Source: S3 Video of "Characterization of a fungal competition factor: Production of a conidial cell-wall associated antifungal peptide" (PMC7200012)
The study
The authors make BbAFP1 in yeast, purify it, add it to other fungi, and test what it does to their cells. One test fungus is the plant pathogen Alternaria brassicae, filmed here.

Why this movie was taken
It is the no-peptide control for a companion movie in which cells receive BbAFP1. A. brassicae conidia were pre-cultured for 5 h at 26°C in potato dextrose broth, then given H2DCFDA, a dye that reports reactive oxygen species (green, brighter when they rise). Confocal imaging (excitation 488 nm, emission 535 nm); the green signal is shown over a grey image of the cell. Single panel. Images were taken every 15 s after 5 min with the dye; playback is 24 frames/s, with about 20 distinct images. No clock is printed. Scale bar 10 µm. The frames carry no treatment label; the no-peptide identification rests on the caption and file order.

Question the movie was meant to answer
Without BbAFP1, what does the reactive oxygen species signal do over time, and where in the cells is it?

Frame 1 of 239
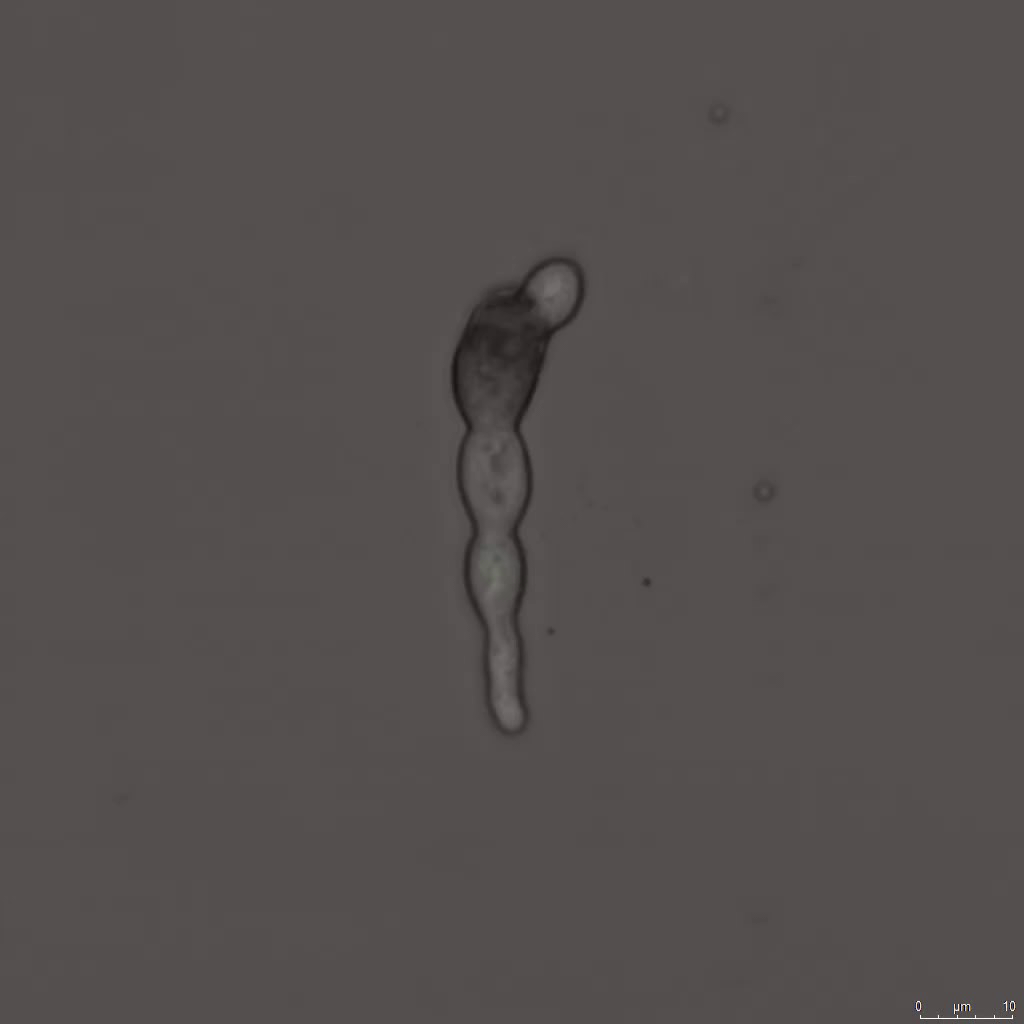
The system is a single *Alternaria brassicae* spore with its pale outgrowths or young cells, early in germination after 5 h in rich broth. One end is a dark cell or cell group about 15 µm long, probably with wall melanin. Two paler, swollen cells follow, pinched where septa probably divide them, and then a narrow, round-ended extension about 11 µm long. The chain could be the spore tapering to its beak, but at about 48 µm it is short for this species, whose conidia measured 122-137 µm with 8-9 cross-septa in one study [PMC9468977]. The pale cells could therefore equally be a swollen, septate germ tube growing from a small pigmented spore body. A pale, smooth-walled bulge on the dark part is probably another emerging germ tube.

Germinating fungi respire heavily, so mitochondria leak some superoxide and peroxide, and NADPH oxidases can add more; catalases, peroxidases and glutathione normally keep these low. H2DCFDA enters cells, is trapped when esterases cleave it, and fluoresces once oxidised. Because that oxidation is essentially irreversible, the signal leans toward accumulated oxidation rather than the momentary level. This control asks how much arises without BbAFP1.

About 5 min into dye exposure, oxidation is low and uneven: only the pale cell next to the narrow extension shows faint, patchy signal in its interior, with none evident along the wall. That cell may have more active mitochondria, or simply more dye or esterase activity. Pigment could hide weak signal in the dark cell. The smooth outlines suggest an intact spore, though one frame cannot prove viability.

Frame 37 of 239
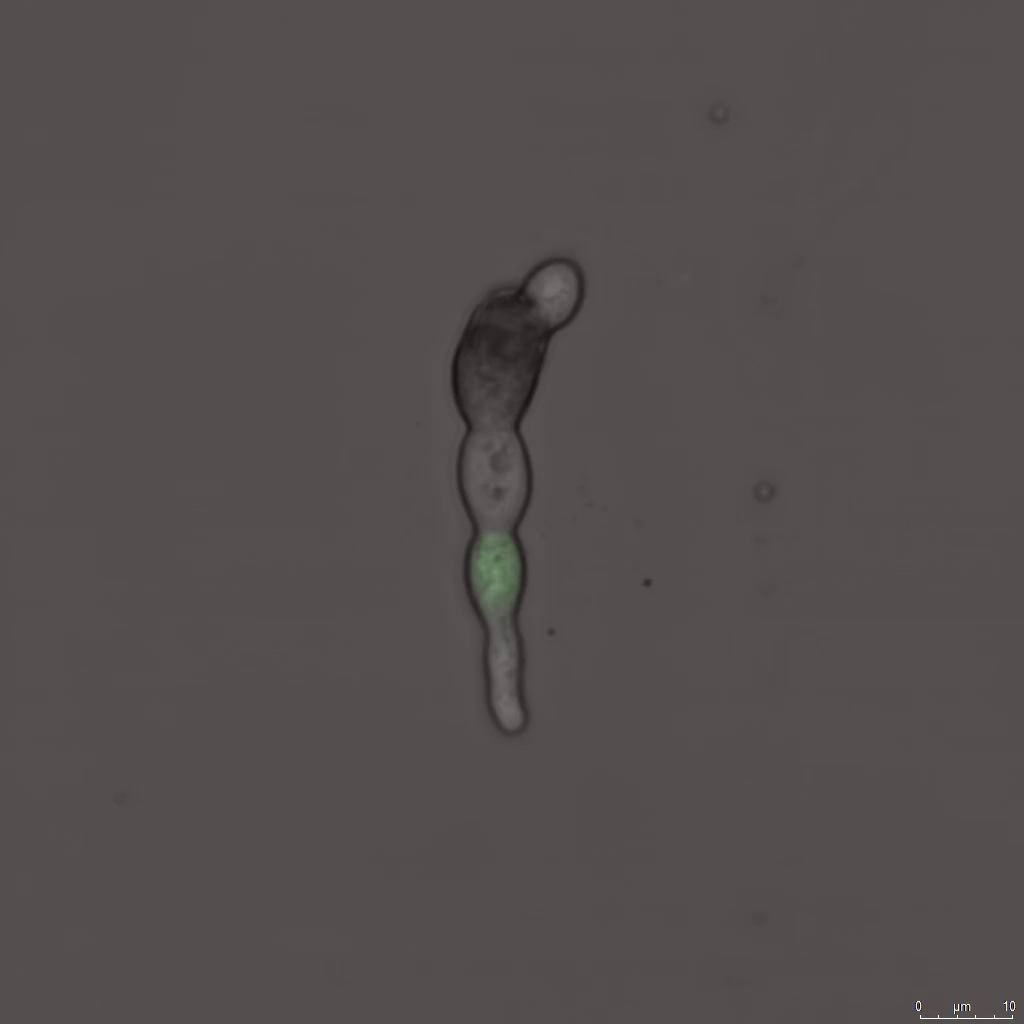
The cell next to the narrow extension is accumulating oxidised dye quickly even without peptide. Over roughly 45 s (about three imaging intervals) its signal goes from faint patches to filling most of the interior, with little gain at first and larger steps later. The spread suggests oxidised dye in the cytosol, while small dark bodies that exclude it may be vacuoles or lipid droplets. The wall shows no distinct signal.

The signal stops abruptly at the constriction with the neighbouring pale cell, which stays dark. This supports a septum there, its pore probably plugged or passing little dye. Toward the extension it tapers, with a faint trace in the neck, so some dye may pass that way.

Respiration-derived peroxide could drive the rise, but so could continuing dye uptake and cleavage, or photo-oxidation by repeated 488 nm scans. Illumination alone would not explain one cell responding, unless that cell holds more dye. The outline is unchanged, with no visible swelling, collapse or tip growth.

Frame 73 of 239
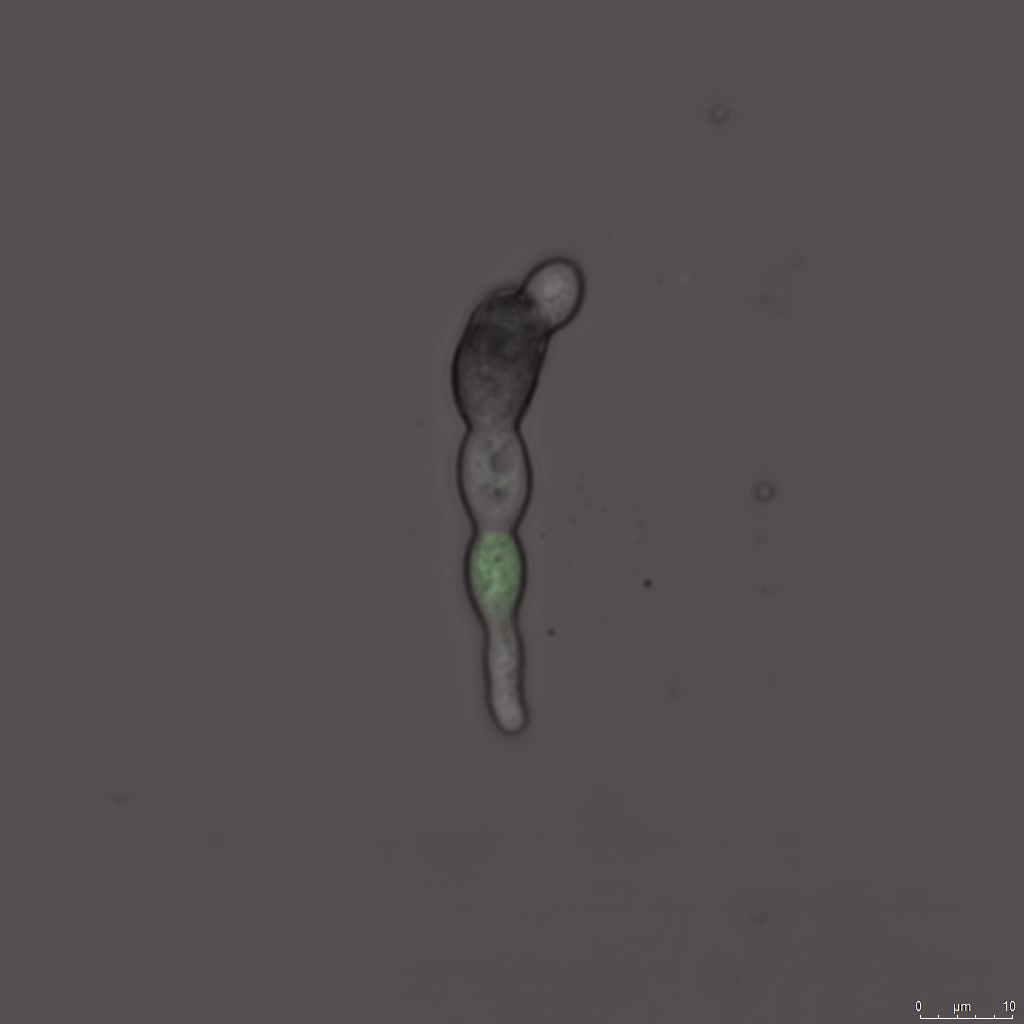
The oxidised-dye signal has peaked in the cell next to the extension, while a second, much weaker response may be starting in its pale neighbour. The first cell gains almost nothing after 45 s, peaks near 60 s and is about 7% below that peak at 90 s, and its signal looks grainier, with small dark bodies still excluding dye. Peroxide production may have been matched by antioxidant enzymes, but because the dye records accumulated oxidation, a plateau could equally mean that its unoxidised dye is running low, or that leakage and bleaching offset new oxidation.

The neighbour, the middle cell, shows faint patches around its large, vacuole-like bodies from about 75 s, clearer at 90 s. A small dye should spread through a cell this size within seconds, so where the patches lie says little about where dye entered. The timing is more telling: this cell showed no detectable signal while the first was already near its brightest, which favours its oxidising its own dye behind a septum, although slow transfer is not excluded. A trace appears in the dark, pigmented cell at the same time, too weak to interpret. The extension has not filled, which weakens the earlier idea of dye passing into it, and the spore's outline remains intact.

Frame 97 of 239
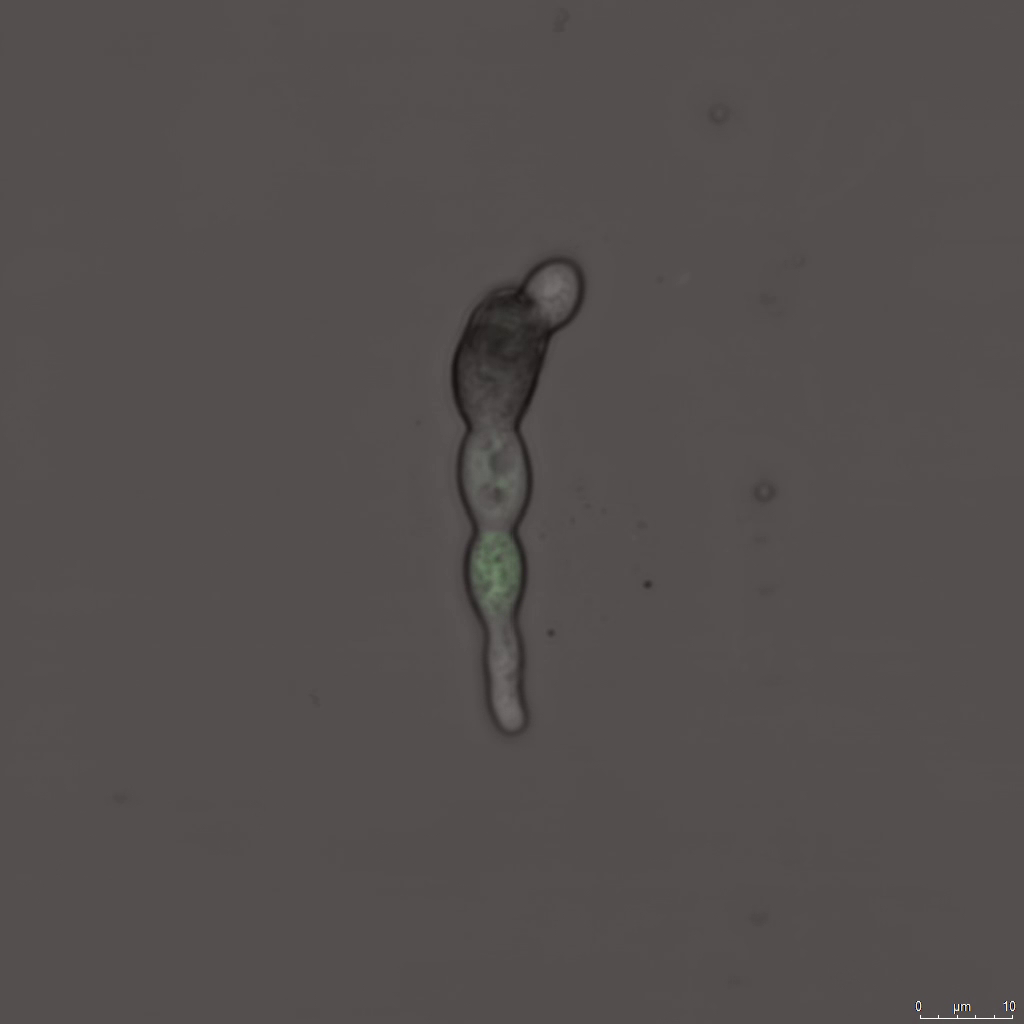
The middle pale cell is now clearly oxidising dye, confirming the weak response suspected earlier, while the first cell has begun to lose signal. Over about 30 s (two imaging intervals), the middle cell's faint patches spread through most of its cytoplasm, with similar gains in both intervals. The end next to the brighter cell lags but fills too, reaching roughly half the signal of the cell's centre, so the pattern does not say where the dye came from. The two cells seem to share a process but run it on different schedules, perhaps because they differ in dye loading, respiration or antioxidant capacity.

The middle cell's round bodies stand out as unstained, as vacuoles or lipid droplets would if the dye is cytosolic. Near the first cell, two irregular dark patches give way to one rounder body, perhaps vacuoles fusing or one swelling, though a small focus change could add to the effect.

The first cell falls by about a quarter and becomes more mottled as its dark bodies grow more distinct. Since oxidised dye does not revert, this loss points to bleaching, leakage or a more acidic cytosol rather than falling peroxide. The pigmented cell shows slightly more trace signal, still marginal. The extension and bulge remain without clear signal, and no cell changes outline.

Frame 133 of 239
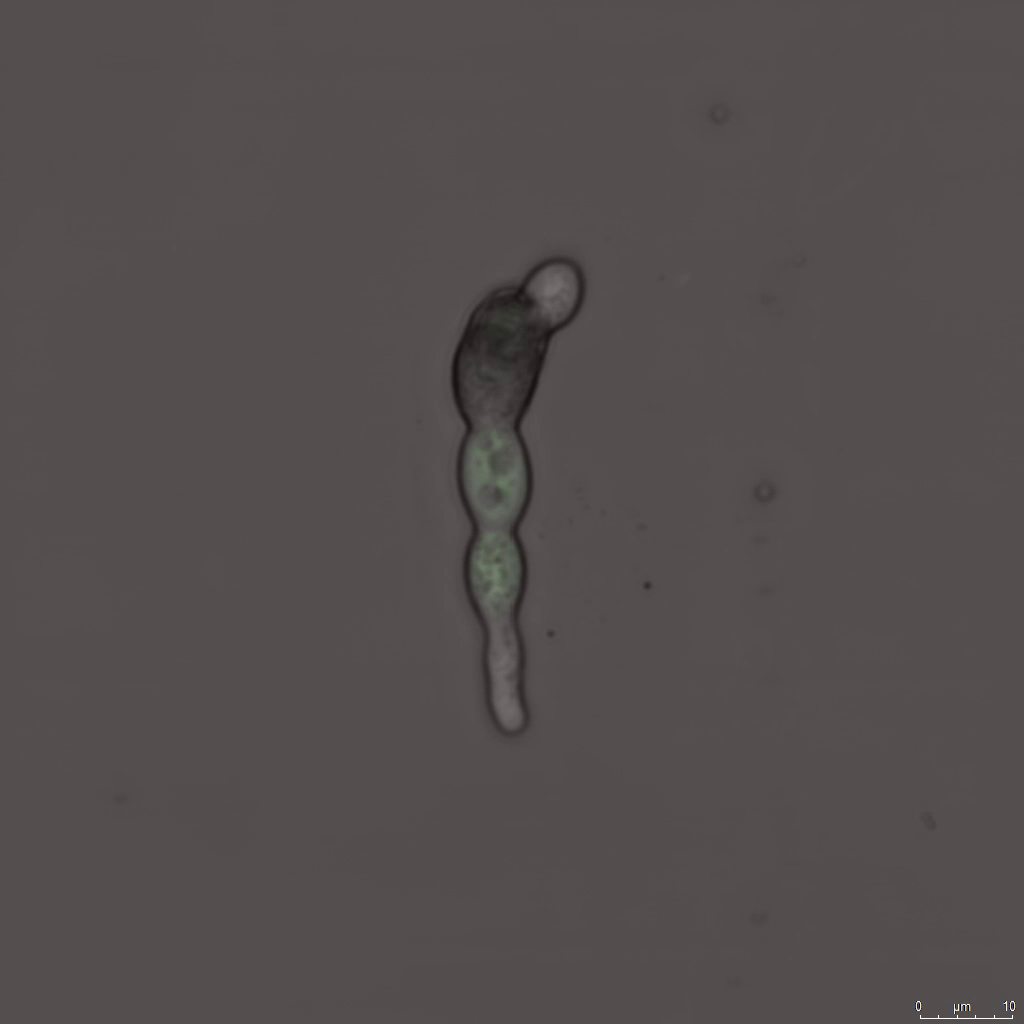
The two pale cells are now moving in opposite directions: the middle cell keeps accumulating oxidised dye while the first responder keeps losing it. Over about 45 s the middle cell's signal more than doubles, rising at every step and most strongly in the cytoplasm between its dye-excluding bodies. The body nearest the first cell is now a clear sphere about 3 µm across, and a smaller round body appears beside the largest one. Both look like vacuoles enlarging or fusing, though a focus change could sharpen them.

The first cell's signal falls by nearly 40%. It fades in proportion along the whole cell, as expected for a mixed pool of dye, while dark bodies break it into a coarse mottle. Antioxidants cannot reverse dye oxidation, so this cell is probably losing dye faster than it forms it, by bleaching, leakage or export; in budding yeast, membrane transporters can expel fluorescein-type dyes. A more acidic cytosol would also dim the dye, since DCF fluorescence is strongly suppressed at acidic pH [PMC9329753]. The middle cell gains under the same scans, so bleaching there must be slower than new oxidation.

The pigmented cell gains a little signal toward its bulge-bearing end, small but rising at each step, suggesting it too oxidises dye. The extension stays essentially unlabelled, and the spore's outline is unchanged.

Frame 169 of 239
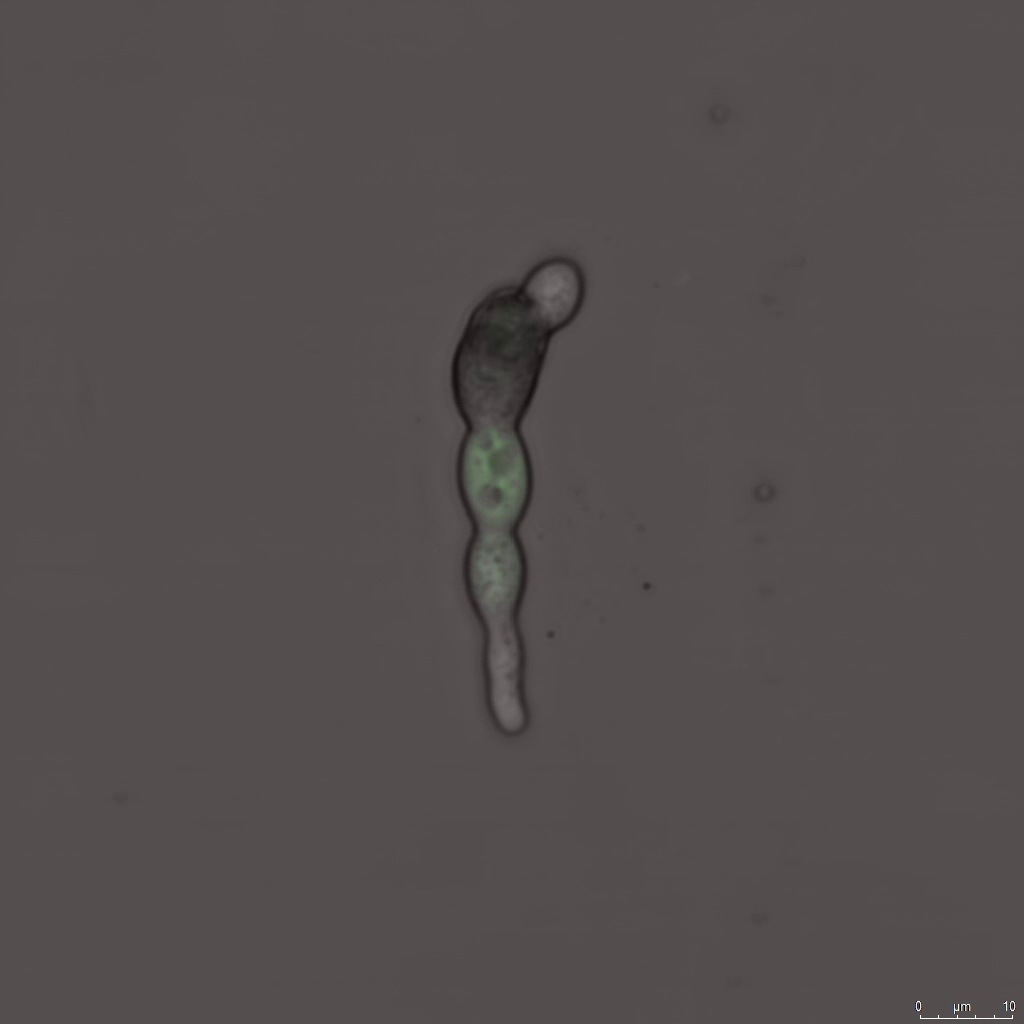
The middle pale cell overtakes the first responder at about 180 s: over about 45 s it keeps gaining oxidised dye at a steady rate while the first cell keeps losing it. If brightness tracks dye concentration similarly in both cells, the middle cell is now gaining against the gradient. Diffusion of oxidised dye from its neighbour cannot do that, so the middle cell is probably oxidising dye itself, although unoxidised dye could still arrive unseen.

The first cell's signal drops by about another quarter, more slowly than before and still in proportion along the cell. Its dark bodies also become fewer and fainter, leaving its centre clearer in transmitted light, so vacuoles or granules may be fusing or dispersing. Bleaching, leakage, export or acidification still fit the dimming, and the loss does not show that peroxide is falling.

The pigmented cell gains slightly, while the extension and bulge remain essentially unlabelled. The spore's outline and the middle cell's vacuole-like bodies persist, so no collapse accompanies this peptide-free oxidation.

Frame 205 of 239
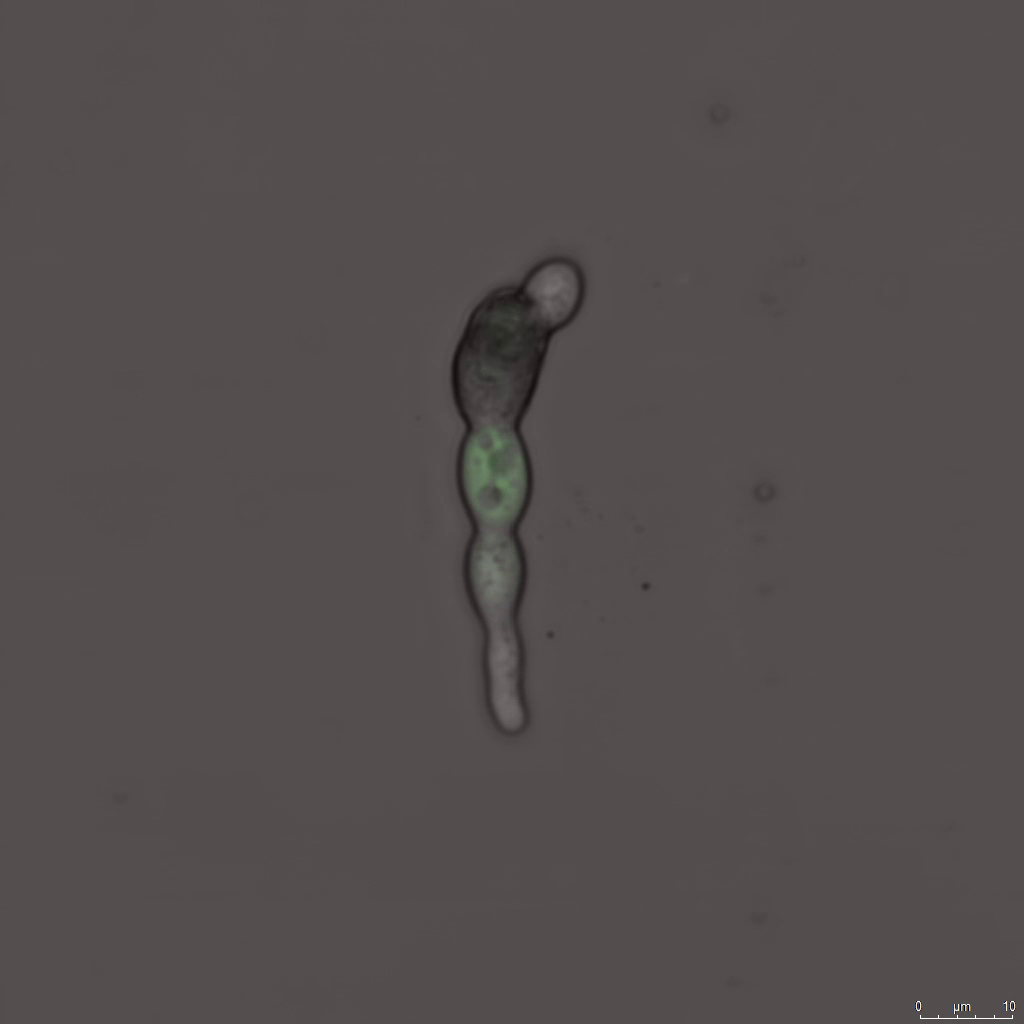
The middle pale cell is approaching a plateau in oxidised dye, while the first responder has lost most of its signal. Over about 45 s the middle cell makes most of its gain in the first interval and only small steps after that, and its cytoplasm still outlines the unstained, vacuole-like bodies. It seems to be repeating the first cell's course later and more slowly, as expected if each cell oxidises a limited pool of its own dye, although a balance between new oxidation and bleaching or export would look the same.

The first cell falls to about a fifth of its peak, a weak and even residue. Its interior also changes: most of the dark bodies that crowded it have faded, and its centre turns clear and bright in transmitted light. Small vacuoles or granules may have merged or dissolved, or the cytoplasm may be altered by light or stress; the movie cannot tell these apart.

The pigmented cell barely changes. The extension remains unlabelled, and its tip has advanced by less than about 0.1 µm since the start, more than 4 min earlier, so it shows no measurable growth. The outline stays intact, which excludes gross collapse but does not prove that every cell is healthy.

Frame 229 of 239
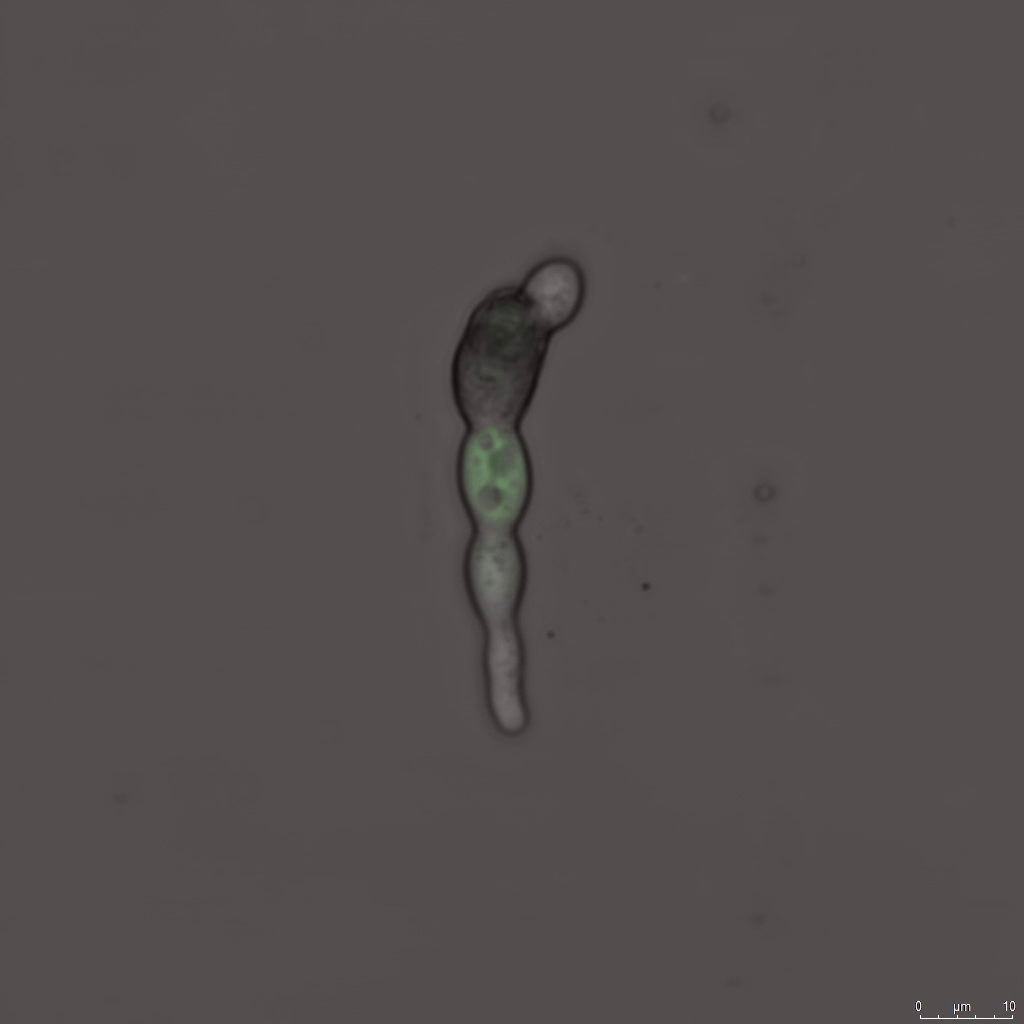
The spore has nearly settled. Over about 30 s the middle pale cell gains only about 4% in oxidised dye, which supports the plateau suspected earlier. Its cytoplasm stays labelled around the same unstained, vacuole-like bodies. The first responder keeps only a weak, diffuse residue and loses little more, so its fast loss is over, probably because little fluorescent dye remains. It does not brighten again, so any peroxide it still makes now goes largely unreported.

The few dark bodies left in the first responder stay in place to within about 0.2 µm, so its cytoplasm shows no streaming or obvious transport at this sampling. With its cleared centre and lost dye, this leaves open whether the cell is healthy, merely quiet, or harmed by light or leakage; a viability dye would be needed. The pigmented cell and extension are unchanged, and the outline is intact.

Without peptide, then, this spore's cells oxidise dye at different times in the cytoplasm. A rise in one cell of a peptide-treated spore would therefore not by itself show a BbAFP1 effect.

